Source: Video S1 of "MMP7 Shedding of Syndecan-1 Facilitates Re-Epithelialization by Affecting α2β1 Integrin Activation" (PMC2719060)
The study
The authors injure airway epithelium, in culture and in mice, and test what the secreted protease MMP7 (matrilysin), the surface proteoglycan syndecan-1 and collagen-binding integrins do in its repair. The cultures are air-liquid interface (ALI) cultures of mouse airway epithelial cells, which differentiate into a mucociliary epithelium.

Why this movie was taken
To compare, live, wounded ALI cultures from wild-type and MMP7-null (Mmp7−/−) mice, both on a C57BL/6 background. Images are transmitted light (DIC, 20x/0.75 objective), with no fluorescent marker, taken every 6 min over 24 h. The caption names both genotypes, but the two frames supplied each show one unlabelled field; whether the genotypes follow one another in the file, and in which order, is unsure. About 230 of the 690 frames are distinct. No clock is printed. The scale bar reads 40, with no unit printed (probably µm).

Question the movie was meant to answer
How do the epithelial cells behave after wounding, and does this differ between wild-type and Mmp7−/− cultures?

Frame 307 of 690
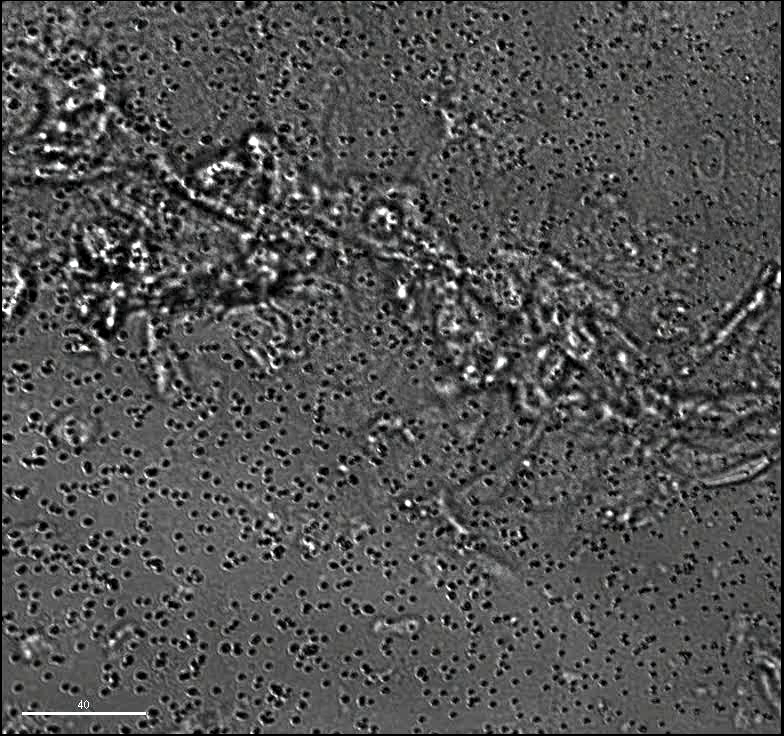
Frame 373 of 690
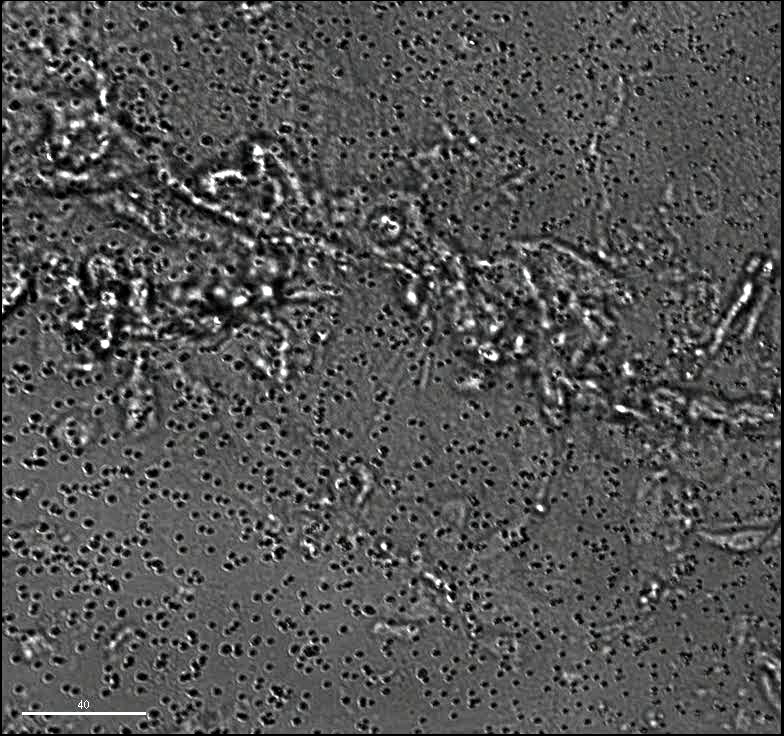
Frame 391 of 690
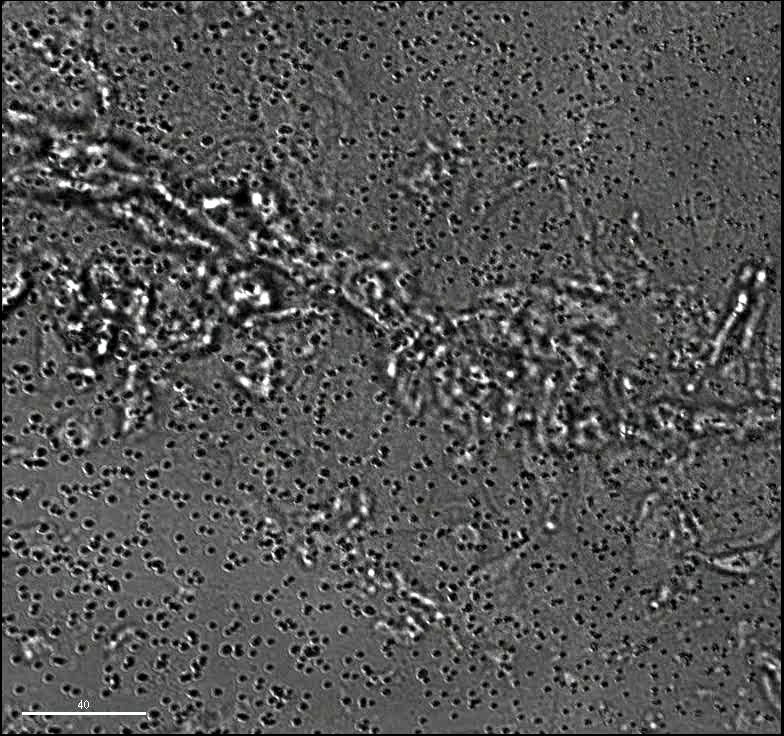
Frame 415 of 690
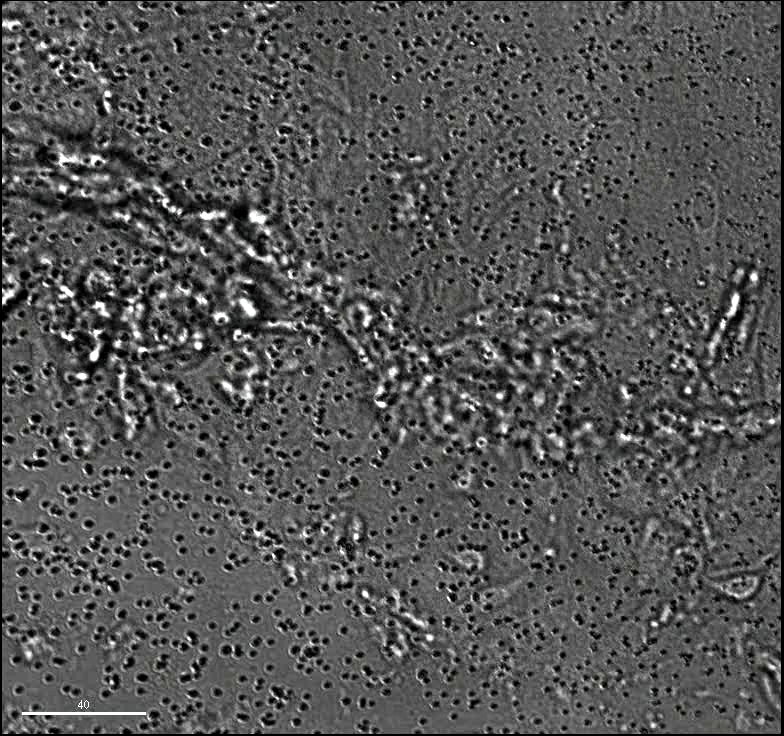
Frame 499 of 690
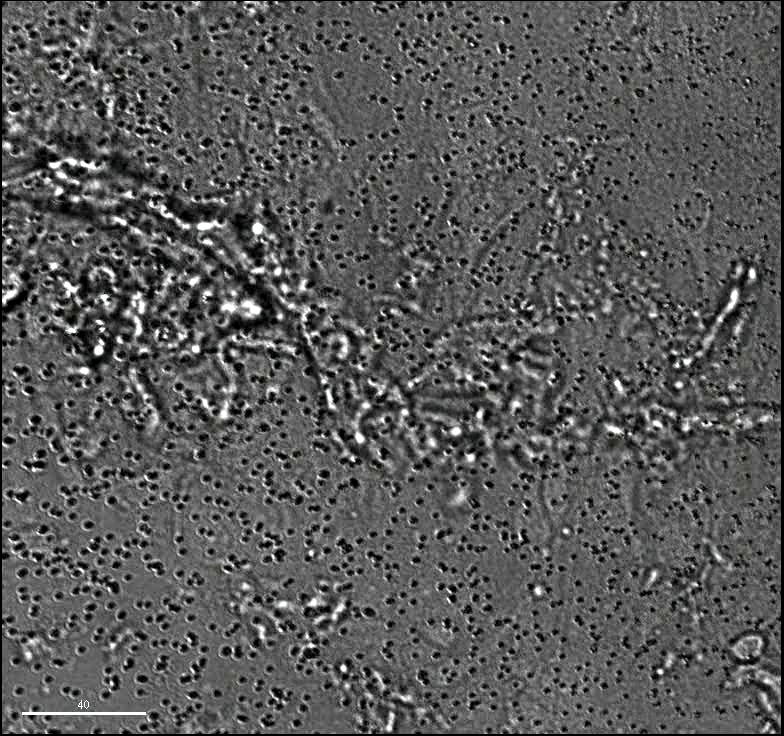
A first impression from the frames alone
Thin epithelium spreads independently of the thick layer it passes under or through. Seen: the thin front and the granules on it keep moving into the wound while the thick ridge stalls (about 307-373), lurches (373-391) and recoils (about 575-601). Flat tissue lies on both sides of the ridge by the end. Known: airway basal cells can flatten and migrate to restore coverage after injury. Inference: repair here may come from a basal layer crawling beneath detached differentiated cells or mucus. A single sheet pulling its followers would not let the ridge retreat while nearby thin cells advance. The layering itself cannot be resolved in DIC.

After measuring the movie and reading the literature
Thin healing front largely ignores the thick ridge
In one wounded mouse airway culture a thin sheet of cells closes the gap fairly steadily while a thick ridge at the old wound edge stops, slides forward and springs back, so the two are largely, though not perfectly, uncoupled; the ridge may simply be torn tissue or debris.

What cannot be settled comes first: this is one unlabelled field with one ridge and two abrupt events, without side views or markers. Passage of cells beneath the ridge was not tracked, and activity in the strip the recoil vacated was equivocal.

The movement itself is real. Relative to the membrane pores, which stay fixed through both events, a thin pore-revealing layer advances about 3-5.6 px per 6 min and nears the field's lower edge after 14-16 h. The thick ridge travels with it until about frame 200; the front then emerges ahead of it, at about 175-235. The ridge stalls at 310-373 (0.06 px per frame) while thin tissue ahead moves 2.2-2.8, lurches about 54 px over 373-391, and springs back at 575-577, its left part by 29 then 12 px.

Thin cells mostly do not share these jumps. At frame 385, 55 of 71 ridge-zone windows moved more than 6 px against 11 of 82 ahead; at 575, 50 of 61 against 2 of 114, and those two follow the ridge's lip. Forward speed does not track ridge steps (rho 0.16, p 0.13, n=90). Independence is not complete: the left granule cluster ahead rose from 2 to 4 px per frame during the lurch and fell back, in one of three columns, while none of the three reversed in the recoil. In the strip touching the ridge, 8 of 17 and 9 of 34 windows recoiled with it, and lip and thin cells cannot be told apart there. Beaded strands behind also jump with the ridge in the lurch.

The ridge's identity is inferred. The simplest reading is a scraped, rolled margin of torn cells and mucus, loosely attached and side-tethered over crawling cells. Bright rims appear at 0 h in the paper's wound figures, and Fig 8's wild-type control shows a remnant behind the drawn front, though elsewhere the line follows the bright material. A basal layer creeping under living differentiated cells would look similar, but no marker supports it, and a human airway study saw keratin-5 cells leading at 6 h only. A compliant connection is a fair rival.

The passages read in the source paper do not describe the ridge. Uncoupled layers are known in skin, where basal cells migrate and suprabasal cells stay. What is left as new is modest: one airway-culture example of a front that keeps advancing through a lurch and recoil of the thick margin. Side views with keratin-5, cilia, mucin and viability labels, in replicate, would decide what the ridge is.

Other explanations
(1) A basal (keratin-5) layer crawling out beneath living differentiated cells: about 15%. For: same kinematics; basal and suprabasal cells uncouple in skin (PMC7723264). Against: no marker; ridge moves like a tethered passive body; PMC5581193 finds keratin-5 cells at the edge at 6 h but not thereafter, apical cells dominating closure.
(2) One connected tissue with a compliant link or elastic fold: about 14%. For: joint motion until about frame 200; left cluster ahead sped up in the lurch; near-ridge windows recoiled. Against: 0 of 3 columns ahead were pulled back in the recoil; ahead speed does not follow ridge steps overall.
(3) Stage, focus or splice artefact: about 3%. Against: pores fixed in both events; lurch spread over six distinct frames. A knock or fluid flow may have triggered the recoil; that would still show a loose ridge.

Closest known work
Nearest: PMC7723264 (opened, passages): mouse skin scratch wounds in vivo; basal keratinocytes migrate while suprabasal cells stay in place. Same: moving lower layer uncoupled from upper. Differs: skin, labelled layers. Left as new here: in an airway culture, the front keeps its direction through a lurch and a recoil of a thick ridge.
PMC5581193 (opened, passages): scratched human small-airway ALI with time-lapse; disrupted cells at wound edges, rapid migration, keratin-5 cells at the edge at 6 h only. Same assay type; no ridge tracking in the passages read.
PMC4556056 (opened, passages): TE-10 scratch; monolayer front and stratified margin measured separately, moving forward as a group. Differs: no uncoupling or recoil in the passages read.
PMC10151827 (opened, passages): basal and apical airway cells elongate together in unjamming; no wound.
PMC3607850, PMC6145058, PMC2672070: search results only, not opened.

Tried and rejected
Front detection by contiguous activity was erratic; replaced by first sustained crossing per row. First flow script printed nothing; its tracks were analysed in checks. Activity in the vacated strip was equivocal (8.8 vs bare 8.1; 11.9 vs 5.9). Ridge registration slips at 323 and 367, so long-interval sums are not used. Total independence rejected after a check: one of three columns ahead sped up in the lurch. Drift, splice and focus explanations rejected with pores. Ten literature searches found no direct report of a ridge recoiling over a moving airway front.

